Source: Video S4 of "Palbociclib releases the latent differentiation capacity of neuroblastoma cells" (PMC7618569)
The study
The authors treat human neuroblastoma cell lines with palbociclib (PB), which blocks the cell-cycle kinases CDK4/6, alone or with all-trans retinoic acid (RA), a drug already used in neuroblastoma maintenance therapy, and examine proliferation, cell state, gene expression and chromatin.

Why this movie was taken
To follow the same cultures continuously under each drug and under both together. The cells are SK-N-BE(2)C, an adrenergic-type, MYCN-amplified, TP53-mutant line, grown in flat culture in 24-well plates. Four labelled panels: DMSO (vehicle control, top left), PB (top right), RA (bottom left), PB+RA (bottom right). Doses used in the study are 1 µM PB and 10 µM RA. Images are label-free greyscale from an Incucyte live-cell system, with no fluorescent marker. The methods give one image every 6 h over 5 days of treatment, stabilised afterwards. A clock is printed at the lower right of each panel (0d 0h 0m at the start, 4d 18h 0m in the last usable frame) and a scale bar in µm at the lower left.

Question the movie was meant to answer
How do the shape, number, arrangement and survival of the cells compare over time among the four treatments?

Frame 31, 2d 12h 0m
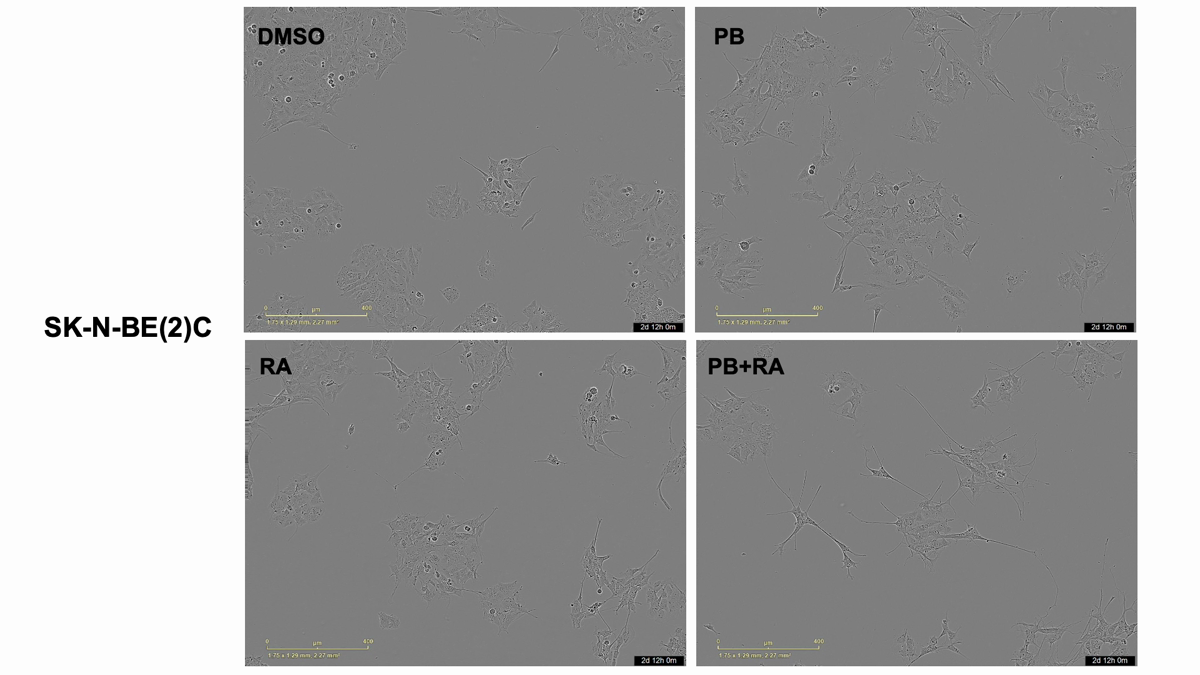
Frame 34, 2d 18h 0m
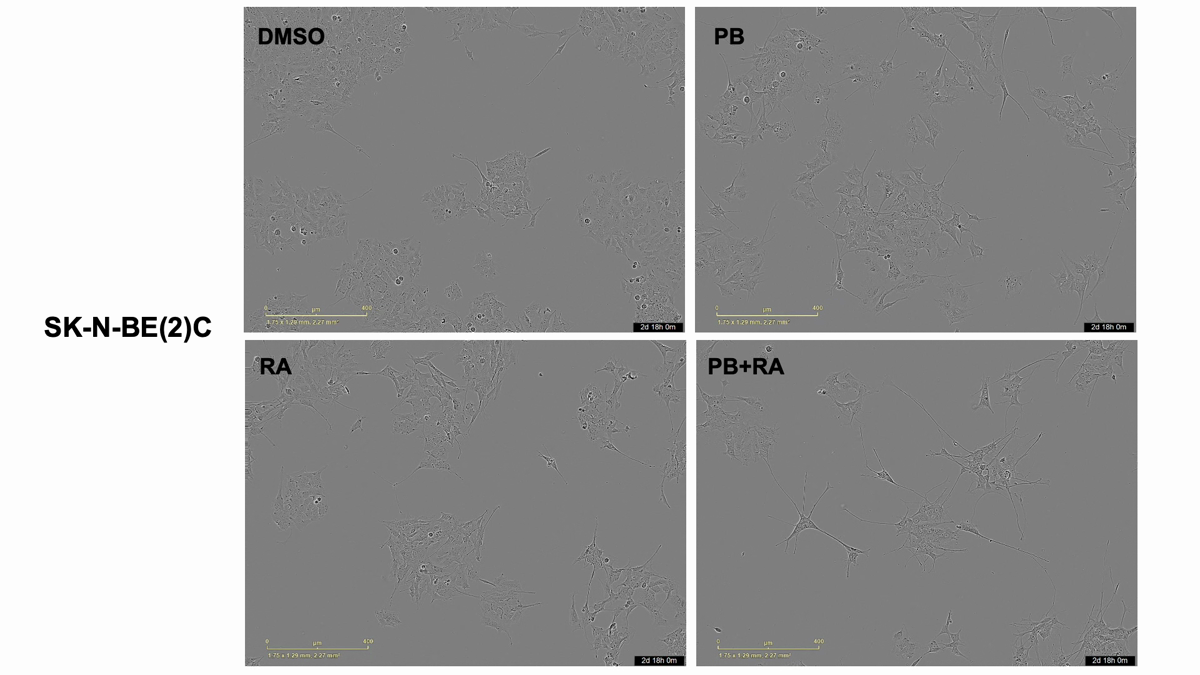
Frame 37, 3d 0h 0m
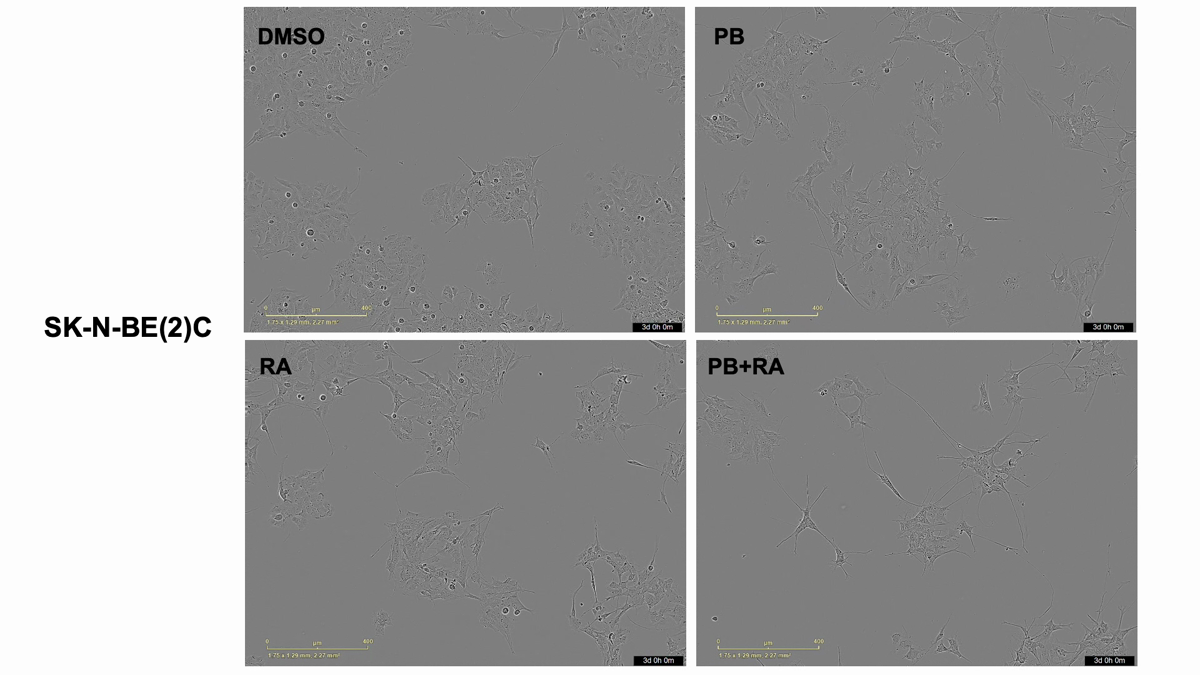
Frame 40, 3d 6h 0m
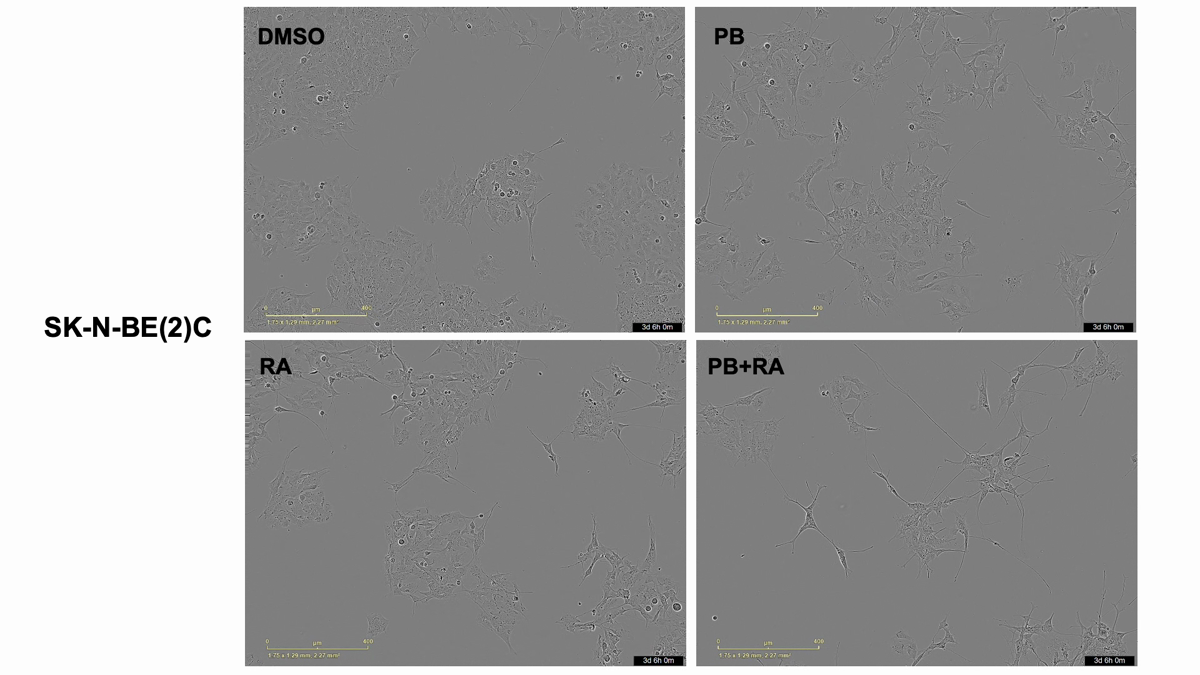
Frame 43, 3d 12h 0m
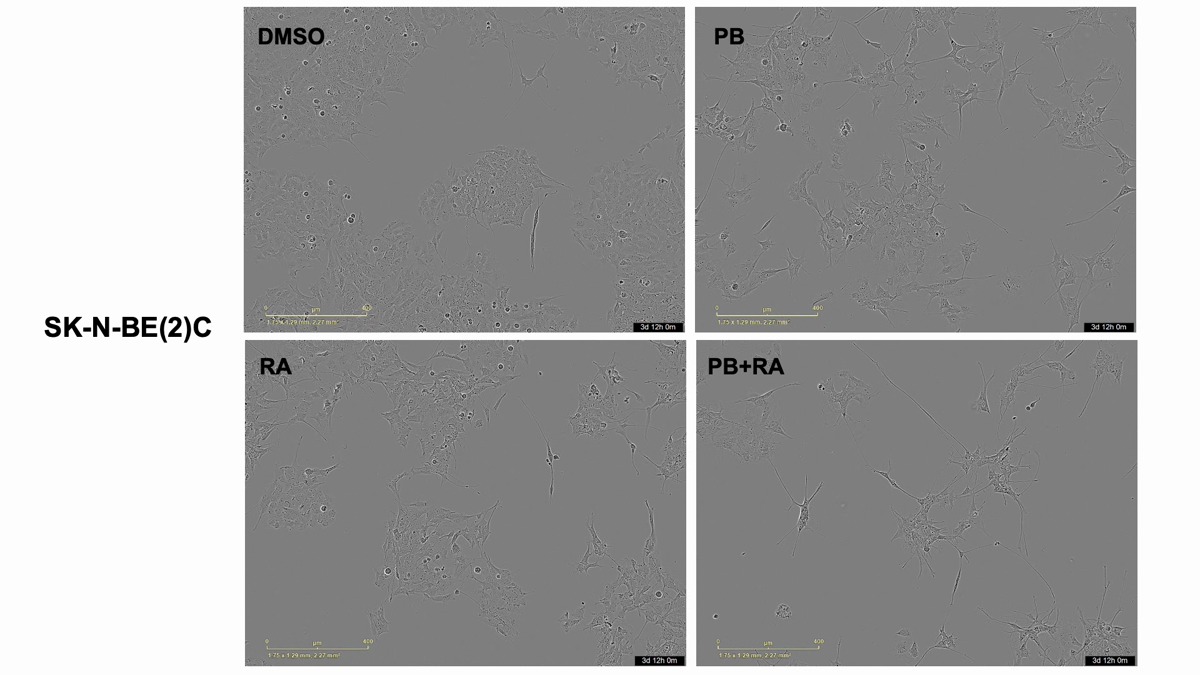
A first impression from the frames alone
Palbociclib-alone cultures keep gaining area with little rounding, and adding retinoic acid stops that gain. Seen: by my notes, PB cells go from about 11% to about 50% of the field with few round cells (about 13 at the end). PB+RA rises from about 8% to about 21% by 2d 12h and then stays flat. Established: cells held in G1 by CDK4/6 inhibition can keep growing through mTOR-driven biosynthesis and become large and flat. Inference: much of the PB expansion may be hypertrophy and spreading rather than division. The main added effect of RA may then be to convert growing, spreading G1 cells into compact bodies with thin processes, so the drugs would differ in what arrested cells do with their mass as well as in arrest. If so, area or confluence readouts would overstate the antiproliferative synergy. Residual division in PB and condensation in PB+RA are the main alternatives.

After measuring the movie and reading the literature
Area gain under palbociclib fits slow division
Neuroblastoma cells on palbociclib alone keep covering more of the dish while adding retinoic acid stops this after about 2.5 days, and the paper's separate cell counts and DNA-synthesis data suggest that slow continued division, rather than cell enlargement, accounts for most of the spread.

The decisive tests are missing: there are no nuclear counts in these wells, no cell volumes and no mTOR inhibitor, and counting nuclei in the movie failed. What follows on cause is inference.

The observation holds. In one field per arm, palbociclib alone and palbociclib plus retinoic acid spread at the same early rate (doubling 42-44 h), then part at about 2.5 days. Over the last 54 h palbociclib gains 1.62-fold [1.37-1.99] and the combination 0.98 [0.85-1.13]; these intervals reflect scatter within a field, not between wells. The late split appears in 2 of 2 other four-arm movies, in IMR-32 and SH-SY5Y. IMR-32 diverges from day 1 and clusters, so it is weaker support. The palbociclib-only gain repeats in Video S1, the same line.

The interpretation, that much of the palbociclib gain is enlargement, is not supported. The paper counted cells in four experiments (Fig. 5G). By my reading, palbociclib cultures have about 2.9 times their starting number at day 3; area in the movie is up 3.1 times. The combination has 2.1 times the number and 2.6 times the area. EdU labels about 40% of palbociclib cells against 17% in the combination on day 4-5, enough to allow the late gain. The authors say that palbociclib cells continue to divide slowly.

Some results go the other way. Palbociclib area runs 26-27% ahead of count on days 1 and 2, falling to 7% on day 3; the ratio in the combination is erratic (0.87, 1.50, 1.27). Counts stop at day 3, when the arms are only beginning to diverge. Published confluence of palbociclib-expanded cells doubles in about 80 h, slower than early growth here. Colonies visibly loosen in the first two days, though in both arms. Modest spreading per cell is therefore likely, and I put division as the main source at about 0.75.

The reader's other half, compaction under retinoic acid, is partly seen. Thick-body area in the combination falls to 0.68 while total area is flat, and patches draw into clusters with neurites. But of two colonies measured, one shrank slightly and one showed no trend, and detachment is not excluded.

Novelty is low. A later paper from the same group plots confluence for these four treatments in this line (PMC12553970 Fig. 2E; curve not viewed), and overgrowth misleading size-sensitive assays is published in other cells (PMC10912267). What remains is a narrow question: do nuclear counts on days 3-5 fall, hold or rise while combination footprint contracts?

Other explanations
1. Hypertrophy or spreading as the main source of PB area (reader's idea): about 0.15; as a minor contributor, likely. For: area runs 26-27% ahead of count on days 1-2; colonies look looser by day 2; CDK4/6-inhibitor overgrowth is real in other lines (PMC10912267). Against: excess is only 7% by day 3; loosening is seen in PB+RA too; one small PB colony showed no sustained body gain (218, 328, 334, 314, 272, 220, 247, 243, 264 px, 0 h to 4 d; n=1, faint lamella lies outside the mask). mTOR dependence is untested.
2. Contraction in PB+RA: about 0.5 as a contributor to its plateau, 0.15 as the main cause. For: body area 0.68x with flat total area; compact clusters and neurites are visible; EdU predicts some further division. Against: of two PB+RA colonies measured, one shrank slightly (2713 to 2390 px) and the other fluctuated without a trend (2951, 2561, 2620, 3720, 2796 px), both window-limited; area per cell at day 3 is not low (1.27); migration and detachment are not excluded.
3. Field choice or starting density: about 0.07 as sole cause; S5 and S6 repeat the late split, but each arm is one field.
4. Segmentation artefact: under 0.03; stable at three thresholds.

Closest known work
PMC12553970 (opened): nearest. Same group, line and drugs; Fig. 2E plots Incucyte confluence as fold of day 0 for PB, RA, PB+RA and DMSO over 5 days (n=3), and the text says RA consistently enhanced the fall in proliferation. I could not view the curve. Left as new: only the divergence time in this movie and the thick-body contraction.
PMC10912267 (opened): CDK4/6-inhibited cells arrest in G1, keep growing through mTOR and mislead ATP assays. Same concept as the reader's; no RA or confluence in the passages read.
PMC7618569 (source, opened): counts, EdU, PB-only confluence.
PMC12676116 (opened): PB+RA in the same lines; no area analysis in the passages read.
PMC6591221 (opened): BE(2)C, palbociclib with or without ATRA for 3 days; extensions and less proliferation.

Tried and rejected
Counting nuclei in enlarged colonies of S4 and S1: unreliable at about 3-4 um per pixel. Fixed-window colony areas: merging and crossing the window edge; the last PB value, 1254 px, is neighbours moving in. Mitosis counts: 6 h sampling misses most, and round cells may be dead. Body area in S5 and S6: opening is unreliable on thin cells, not used. That area overstates the added RA effect by day 3: not found, as the PB+RA/PB ratio is 0.85 for area and about 0.71 for counts, both with wide error. The day-5 ATP ratio (about 0.6, Fig. 5K, PB vs PB+RA not significant) resembles the final area-fold ratio, 0.57; since ATP follows mass as well as number, this cannot separate size from number.

